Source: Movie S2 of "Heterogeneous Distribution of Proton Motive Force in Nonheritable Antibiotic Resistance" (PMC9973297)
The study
The authors expose exponentially growing Escherichia coli (wild-type motility strain RP437) to two antibiotics in sequence, rifampicin then ampicillin, and measure motility, membrane potential, membrane integrity and regrowth in the treated population.

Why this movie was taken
It is part of a live-dead assay of membrane integrity. Cells were given rifampicin (100 µg/mL, 30 min), then ampicillin (100 µg/mL, 3 h in the standard protocol), washed into motility buffer and stained with two nucleic acid dyes: SYTO 9 (green) and propidium iodide (red), which enters only cells with damaged membranes. This movie is a single panel showing the red channel only; a companion movie shows the green channel. Fluorescence microscopy, 20× objective, 100 frames. Scale bar 5 µm. No clock is printed; the methods give 0.05 frames per second, but this may be a slip for 0.05 s per frame, so the timing is unsure.

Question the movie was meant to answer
How do the cells labelled by propidium iodide behave over time: do they swim, rotate in place, or stay still?

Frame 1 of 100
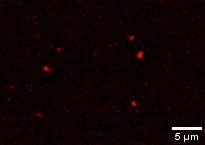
These E. coli cells have probably lost the barrier that keeps propidium iodide out, so the dye has reached their nucleic acids; intact neighbours, if present, are invisible in this channel. In a healthy RP437 cell, respiration pumps protons across the inner membrane, and their return through the stators turns the flagellar motors, driving runs and tumbles at roughly 20 µm/s. Rifampicin blocks RNA polymerase and so halts growth. Ampicillin then inhibits cell-wall crosslinking, which in other work kills in proportion to growth rate, so nearly all rifampicin-arrested cells survive it [PMC10167475]. A membrane leaky enough to admit propidium should also leak ions, collapse the proton motive force and stop the motors. The movie tests that link: an energised cell would swim, or rotate if tethered, whereas a de-energised one should only jiggle by Brownian motion.

At the start, four clearly labelled cells and about three fainter ones lie scattered, mostly apart. The faint cells may have taken up less dye, hold less nucleic acid or sit out of focus. The bright signals are compact, about 0.7–1 µm long. That could mean condensed or remaining nucleoid or rods seen partly end-on, but SYTO 9-stained cells in the companion movie span about 0.6–1.7 µm by the same scale bar, so these could equally be whole short cells. One frame cannot reveal motility, nor what fraction of the population is damaged.

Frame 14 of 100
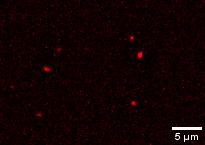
The propidium-labelled cells are neither swimming nor visibly rotating. The clearly labelled cells hold their positions to within about 0.15 µm, and the fainter ones to about 0.3 µm. The most elongated of the clear signals keeps its long axis throughout, whereas a cell spun by a tethered motor should swing round. The nearly round cells test this less well, since a body turning about its own centre would look unchanged. The stillness fits a lost proton motive force, though the dye does not measure it.

Stillness this complete needs a second cause. A freely suspended dead cell of this size should diffuse about 1 µm in 0.65 s (13 intervals of 0.05 s), and much further if frames are 20 s apart. These cells are therefore probably stuck to the glass, which refines my earlier expectation of simple Brownian jiggling. Adhesion could also hold an energised cell still, so immobility alone does not prove dead motors.

No cell clearly gains or loses propidium; the small changes in outline and brightness are flicker, so staining appears steady.

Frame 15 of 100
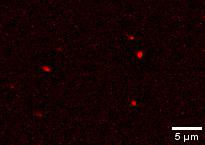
The propidium-labelled cells did not visibly change over this single interval: the clear cells stay within about 0.1 µm of their earlier places and the faint ones within about 0.2 µm. Even at 0.05 s per frame, a swimmer at 20 µm/s would have moved about 1 µm, so none of these cells is running. The stillness still fits membrane-damaged cells without working motors, probably stuck to the glass.

The brightest cell looks slightly more upright and its neighbour flatter, but neither centre moves around a pivot. A cell tethered by one flagellum and turning at several hertz would typically swing by tens of degrees or more per frame and carry its body around the attachment point. The outline changes are more likely noise and compression in signals only a few pixels wide.

Some faint cells dim while another brightens slightly, so there is no consistent sign of propidium entering or leaving.

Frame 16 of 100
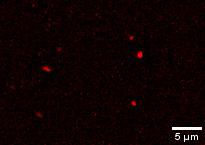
The propidium-labelled cells again neither swim nor rotate: of the seven that can be followed, the clear ones stay in place to within 0.1 µm and the faint ones to within about 0.2 µm. The small outline changes noted in the last interval have partly reversed, with the brightest cell less drawn out and its dimmer neighbour compact again. With no shift of either centre, this supports reading them as noise rather than motor-driven turning.

The elongated cell is the best test, because its long axis would reveal rotation, and it still points the same way. This holds for either possible timing. At 0.05 s per frame, a cell turning at several hertz would usually swing visibly, and at 20 s per frame its sampled angle should look nearly random. The cell is therefore probably fixed to the glass, consistent with stopped motors but not proof of them.

Propidium signal shows no sustained gain or loss, so there is no sign of a cell newly losing its barrier.

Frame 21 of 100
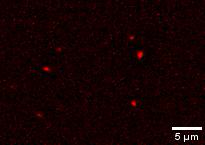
The propidium-labelled cells remain motionless: across these five intervals the clear ones keep their positions to within about 0.1 µm and the faint ones to within about 0.2 µm. The elongated cell looks shorter and slightly flatter at the end, and the brightest cell more tapered below, but both outlines change abruptly in the last frame with no drift of the centres. A turning cell would pass through intermediate angles or scatter widely, so these are most likely noise and compression.

No propidium-positive cell has swum into or out of the field either, so stillness is not limited to the cells first picked out. Stopped motors plus adhesion to the glass remains the likeliest explanation.

No new cell becomes labelled. How much that says depends on the timing: at 0.05 s per frame, about 1 s since the start is too short to expect fresh membrane failure, whereas nearly 7 min at 20 s per frame would suggest that the damage largely preceded imaging.

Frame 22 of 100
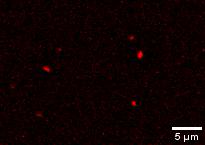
The propidium-labelled cells did not visibly change: all seven stay within about 0.1 µm of where they were, so none swims or pivots about an attachment point. The outline changes in the last frame have reversed in one interval. The elongated cell is longer and more slanted again, and the brightest cell has lost its taper and returned to a compact upright oval, both on unmoved centres. This supports reading those changes as noise and compression rather than flagellar motors turning the cells.

The faint cells flicker in opposite directions, one at the left slightly clearer and another dimmer, so there is no shared gain or loss of propidium that would suggest further membrane failure. The cells still look like already permeable bodies, probably held on the glass with de-energised motors, although adhesion alone could also keep them still.

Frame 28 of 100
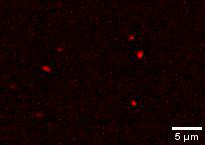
The propidium-labelled cells still neither swim nor rotate. The four clear cells hold their centres to about 0.1 µm over these six intervals, and the three faint ones to about 0.2 µm, where weak signal makes position less certain. The brightest cell alternates between upright and rounder outlines and ends slightly slanted, but its body never swings around an attachment point, so this remains flicker rather than motor output.

The dimmer cell beside it is the most variable: it brightens sharply, fades within two frames, then partly recovers. Fresh membrane failure should instead give a lasting rise, because propidium entering a cell binds its nucleic acids and fluoresces more strongly. Noise and compression probably explain the swings, although a loosely held cell bobbing slightly through focus could add to them. With no sustained gain or loss, these cells look stably permeable and probably stuck to the glass; whether their motors are de-energised remains an inference.

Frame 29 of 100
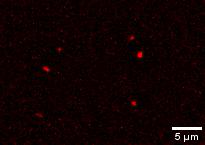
The six propidium-labelled cells that can still be followed neither swim nor rotate, with centres staying within about 0.15 µm. The faint cell low on the left looks more slanted and the brightest cell more upright, but neither is carried around a pivot, so motor-driven turning remains unsupported.

The faintest cell, at the far left, drops out of view in this one interval, and no matching signal appears nearby. It was already barely above background, so noise and compression probably hid it. A cell lifting off the glass and out of focus, or bursting and dispersing its stained nucleic acid, could also erase the signal, the latter more plausibly if frames are 20 s apart. Reappearance at the same spot would favour a cell that never left; lasting absence would leave detachment or lysis open. The brighter cells show no comparable loss, so there is no sign of a shared change in membrane permeability.

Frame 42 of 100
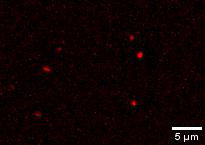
The faintest propidium-labelled cell, at the far left, most likely never left or lysed: its signal returns two frames after it dropped out and stays weakly visible at the same spot. A detached cell would probably have drifted off, and a burst one would have lost its stained nucleic acid, so the earlier gap is best read as signal falling below noise and compression.

All seven cells still neither swim nor rotate. The clear ones hold their centres to about 0.1 µm, and the elongated cell keeps its slant. The faint cell low on the left alternates between slanted, round and flat outlines and wavers by up to about 0.3 µm, but without progressive turning. Slight rocking of a loosely held body is possible; weak signal explains it as well.

The faint upper-left cell dims and partly recovers, so no lasting change in membrane permeability appears. The cells remain probably stuck to the glass, with motor shutdown likely but unproven.

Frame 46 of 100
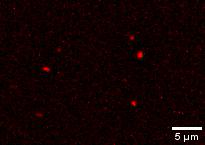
The propidium-labelled cells again neither swim nor rotate. The four clear cells keep their centres within about 0.1 to 0.2 µm, and the elongated cell, though slightly flatter and more compact by the end, never sweeps through an arc as a motor-spun body would.

The faint cell low on the left shifts about 0.3 µm toward its neighbours on the right over these four intervals, fading and then partly recovering as it goes. That matches its earlier wavering, so a loosely held body rocking on the glass is possible, but weak signal could equally move its apparent centre. Swimming would carry it much farther at either timing.

The faintest cell, at the far left, fades, returns at the same spot, then nearly vanishes again, which supports a cell that stays in place near the detection limit. The propidium signals show no shared or lasting change, so these membranes look already permeable rather than newly failing.

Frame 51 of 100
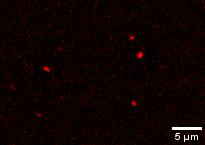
The propidium-labelled cells still neither swim nor rotate: the four clear ones keep their centres within about 0.1 µm, and the elongated cell regains its usual slant after looking flatter, without sweeping through an arc. The faint cell low on the left does not continue its earlier shift and edges back by about 0.15 µm, so that displacement was wavering around a fixed site, not the start of detachment or swimming.

The faint upper-left cell dims over several frames until it is barely above background. Losing stained nucleic acid, bleaching, or tilting slightly out of focus could each do this, but it has dimmed and recovered before, so noise near the detection limit is enough for now. The far-left cell meanwhile reappears at its old spot, again arguing against lysis there. These opposite changes, with the bright cells steady, do not suggest a shared focus shift, general bleaching or a new wave of membrane failure.

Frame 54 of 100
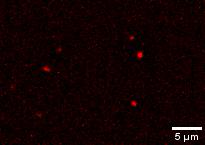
The faint upper-left cell has kept its stained nucleic acid: its propidium signal returns step by step over these three intervals at the same spot. That argues against two explanations left open in the last note, since leaked nucleic acid or bleached dye should not come back. Noise near the detection limit, or a slight tilt through focus, remains enough. Fresh propidium entry could also brighten a cell, but this one is only regaining a level it showed before.

The other faint cells vary independently. The far-left one vanishes for one frame and reappears in place, while the one low on the left fades at the end, so there is no shared change in membrane permeability.

None of the seven cells swims or rotates. The clear ones hold their centres to about 0.1 µm and the elongated cell keeps its slant, still consistent with permeable cells stuck to the glass, their motors probably de-energised.

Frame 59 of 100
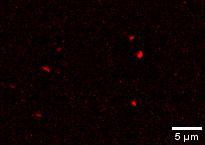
The seven propidium-labelled cells still neither swim nor rotate. The clear ones hold their centres to about 0.1 µm, and the elongated cell keeps its slant even as its outline narrows at the end. A motor-spun body would not return to the same angle in every frame, so adhesion with probably de-energised motors still fits best.

The faint cell low on the left, which was fading in the last note, regains its propidium signal near its old site after one smeared frame, so it has not lost its stained nucleic acid. The far-left cell also dims and returns in place.

A weak spot appears about 2 µm from the elongated cell in the last frame. Nucleic acid released by a lysing cell could look like this, but the cell shows no lasting loss, and similar faint patches come and go around other bright cells, so compression is likelier. Membrane damage shows no sign of progressing.

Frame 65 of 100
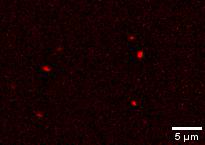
The elongated cell shows no sign of having released nucleic acid: the weak spot beside it is gone one frame later and does not return, while the cell's own propidium signal stays strong. Lysis there now looks unlikely, although a small released fragment drifting away cannot be strictly excluded.

None of the seven cells swims or rotates. The clear ones stay within about 0.1 µm, and the elongated cell looks fuller but keeps its slant. The faint cell low on the left alternates between flat and compact outlines and ends about 0.3 µm from where it began, within its earlier wavering, so loose rocking or weak signal still explains it.

The dimmer cell beside the brightest one and the faint upper-left cell both end weaker, but both have faded and recovered before, and the brightest cell does not dim with them. The membranes therefore still look stably permeable, with no visible new failure.

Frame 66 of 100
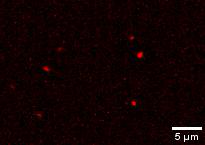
The propidium-labelled cells did not visibly change over this single interval. All seven remain in view, with the clear ones within about 0.1 µm of their earlier positions and the faint ones within about 0.2 µm, so none swims or circles an attachment point. The elongated cell narrows slightly but keeps its slant, and the brightest cell goes from upright to rounder on an unmoved centre, as it has before without any turning.

The faint upper-left cell, which had ended weaker in the last note, is slightly clearer at the same spot, so that dimming again looks like flicker rather than loss of stained nucleic acid. The faint cell low on the left weakens instead, while the dimmer cell beside the brightest one stays about as bright as before. With no shared direction, there is no sign of new membrane failure. Permeable cells stuck to the glass, with motors probably de-energised, still fit best.

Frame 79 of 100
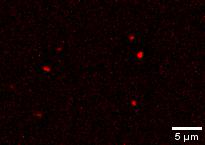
The propidium-labelled cells still behave like permeable bodies that have kept their contents together. Their damaged membranes let a small dye in, yet the stained nucleic acid stays compact in every clear cell, with no spreading halo or lasting loss. Full ampicillin lysis, with wall rupture, would probably scatter much of it, so these envelopes seem leaky rather than burst open, at least while being watched.

The dimmer cell beside the brightest one wavers but ends clearer than before, which supports reading its last fading as flicker rather than lost nucleic acid. The faint cell low on the left broadens once, then tightens again, without moving beyond its usual 0.3 µm.

None of the seven swims or rotates: clear cells hold to about 0.1 µm, and the elongated cell keeps its slant. Attachment to the glass with de-energised motors remains likely but unproven, and no newly permeable cell is convincingly visible.

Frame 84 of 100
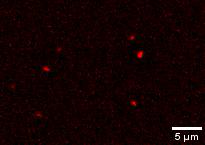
The propidium-labelled cells did not visibly change state: all seven remain stained in place, with no swimming or rotation. The clear ones hold their centres to about 0.1 µm. The brightest cell goes from slanted to upright and back to the same slant, and the elongated cell narrows and then shortens with little change in its tilt. A turning motor would not keep returning a body to one angle, so fixed cells with probably de-energised motors still fit best.

The far-left cell brightens, falls back to its usual faint level and brightens again without being lost, while the one low on the left dims early and ends clearer, so neither has lost its stained nucleic acid. A very weak patch about 4 µm from the brightest cell is gone one frame later. A newly permeable cell should instead keep gaining propidium, so this was probably noise, and membrane failure shows no sign of spreading.

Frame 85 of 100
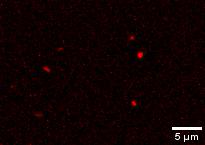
The propidium-labelled cells did not visibly change over this single interval: the four clear ones keep their centres within about 0.1 µm and the three faint ones within about 0.2 µm, so none swims or circles an attachment point. Several outlines change together. The brightest cell becomes rounder, the lone clear cell below it more upright, the elongated cell narrower and slightly steeper, and the faint upper-left cell flatter. Each flagellar motor turns independently, so widely separated cells altering in the same frame points to a shared image-compression step rather than rotation.

The far-left cell and the one low on the left dim but remain at their usual sites, within their earlier flicker, so they show no convincing loss of stained nucleic acid. No new cell becomes labelled. Stably permeable cells stuck to the glass, with motors probably de-energised, still fit best.

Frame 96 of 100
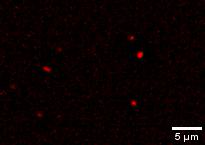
The seven propidium-labelled cells remain stably permeable and neither swim nor rotate. The clear ones hold their centres to about 0.1 µm, and the elongated cell looks compact twice but regains its slanted form. The far-left cell sinks close to background twice and returns in place each time, so its stained nucleic acid has not been lost. Adhesion with probably de-energised motors still fits best.

Small signals flash at two sites on the right border, in separate single frames (92 at one site, 93 and more weakly 95 at the other). The upper site has flashed before, for instance in frames 4, 39 and 80, always at the same place and dark in between. A swimmer would not return to one spot like this, so compression at the picture's border is the likeliest source, although a stained body lying mostly outside the field cannot be excluded. A weak patch about 2 µm from the far-left cell at the end has likewise come and gone at that place before; a newly permeable cell should stay and brighten.

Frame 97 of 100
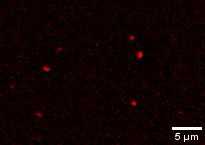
The propidium-labelled cells did not visibly change state over this single interval: all seven remain stained at their sites, the clear ones within about 0.15 µm, and none swims or circles an attachment point. The brightest cell becomes more upright and the elongated cell slightly flatter, but both stay within the outline changes they have shown and reversed before.

The weak patch beside the far-left cell, left open in the last note, has almost faded. That argues against a newly permeable cell, in which propidium should stay bound to nucleic acid and brighten. Another very weak patch shows about 8 µm from the lone clear cell. It is not new, having flashed briefly at that place in frames such as 10, 36 and 46, so it looks like recurring noise rather than a cell taking up dye.

The far-left cell keeps about the same signal, while the dimmer cell beside the brightest one and the faint cell low on the left look clearer. Both only regain levels they have shown before, so there is no sign of a shared change in permeability. Leaky cells stuck to the glass, with motors probably de-energised, still fit best.

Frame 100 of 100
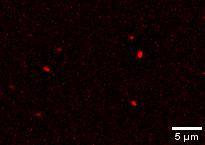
The seven propidium-labelled cells end the movie as they began, permeable and stationary. The clear ones stay within about 0.15 µm, and the brightest broadens, tapers and turns upright again without moving off its site. The far-left cell fades towards background, then returns in place, so it has kept its stained nucleic acid. From the first frames to the last, mean propidium signal changes by no more than about 6% in any of the seven, so neither dye uptake, leakage nor bleaching is evident. The weak patch about 8 µm from the lone clear cell is gone one frame later, so it again fails the persistence test for a newly permeable cell.

Two small signals at the right border, roughly 9 µm apart, flash in the last frame at the same two sites as in frames 92 and 93. Signals fixed in place and dark in most frames are not cells drifting in; border compression is likelier, or stained bodies mostly outside the field.

The movie's answer is therefore that these labelled cells stay still, neither swimming nor visibly rotating. Lost proton motive force probably contributes, but adhesion to the glass could also hold them, and propidium measures neither motor activity nor membrane potential. Unlabelled, intact cells are not shown here.

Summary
*E. coli* swims by letting protons flow back through its flagellar motors, so a membrane leaky enough to admit propidium should also weaken the force that drives them. The seven trackable cells already carried propidium at frame 1, after rifampicin and ampicillin, so their barrier probably failed before imaging. They stayed stained and in place to frame 100, about 5 s later at 0.05 s per frame or 33 min at 20 s. The shorter time is likelier if the companion SYTO 9 movie was recorded the same way: a loose cell there moves only about 0.2 µm per frame along a traceable path, far too little for 20 s of free motion. The four clear cells held their centres to about 0.1 µm, and the faint ones wavered by about 0.2–0.3 µm, rarely more, without net drift. Each cell's mean signal changed by no more than about 6% from start to end. The faintest cell sank to near background at frames such as 29 but returned in place, and the upper-left cell faded by frame 51 and recovered, so neither lost its stained nucleic acid. No cell visibly burst or convincingly became newly permeable. Adhesion to the glass, probably with de-energised motors, best explains this.

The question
The propidium-labelled cells stay still: none of the seven swims or visibly rotates in place. No cell travels or circles an attachment point. Turning about a cell's own centre is firmly excluded only for the elongated and the brightest cells, whose long axes vary by about 5° and 9°; the other two clear cells are nearly round and the faint ones too weak to read. Frames 1, 22, 51, 79 and 100 show the same cells at the same sites. Brief signals at the right border (frames 39, 92, 93 and 100, among others) recur at fixed places and are probably compression, not swimmers. The companion movie shows what motion would look like, with some cells travelling or swinging round, but about half of its SYTO 9 cells are as still as these. Stillness therefore does not by itself mark a damaged cell, and the movie only partly addresses its cause. Seven cells in one field cannot represent the population.

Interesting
First, the stained nucleic acid stays compact, about 0.7–1 µm long in the clear cells. SYTO 9 cells span about 0.6–1.7 µm by the same bar, so these may be whole short cells, condensed remnants or tilted rods, leaky but not burst. I am confident of retention, unsure of form. Phase contrast with membrane and DNA dyes, comparing rifampicin alone with the sequence, would separate these.

Second, propidium brightness differs between cells, and four clear and three faint ones largely keep their ranks. This could reflect different nucleic acid content, degree of damage or focal depth. In surface-attached *E. coli* biofilms, propidium can also coat intact cells by binding nucleic acid outside them [PMC6482146]; whether that applies to these washed cells is unknown. Focal stacks and propidium uptake followed from dye addition, with SYTO 9 in the same cells, would help.

Third, the cells lack the Brownian movement expected of free bodies, so adhesion is likely; whether damaged cells stick more often than intact ones is open, since many SYTO 9 cells are also fixed. Comparing passivated with untreated glass, and heat-killed with treated cells, would test this; tethered-cell assays with a membrane-potential dye would test the motors.

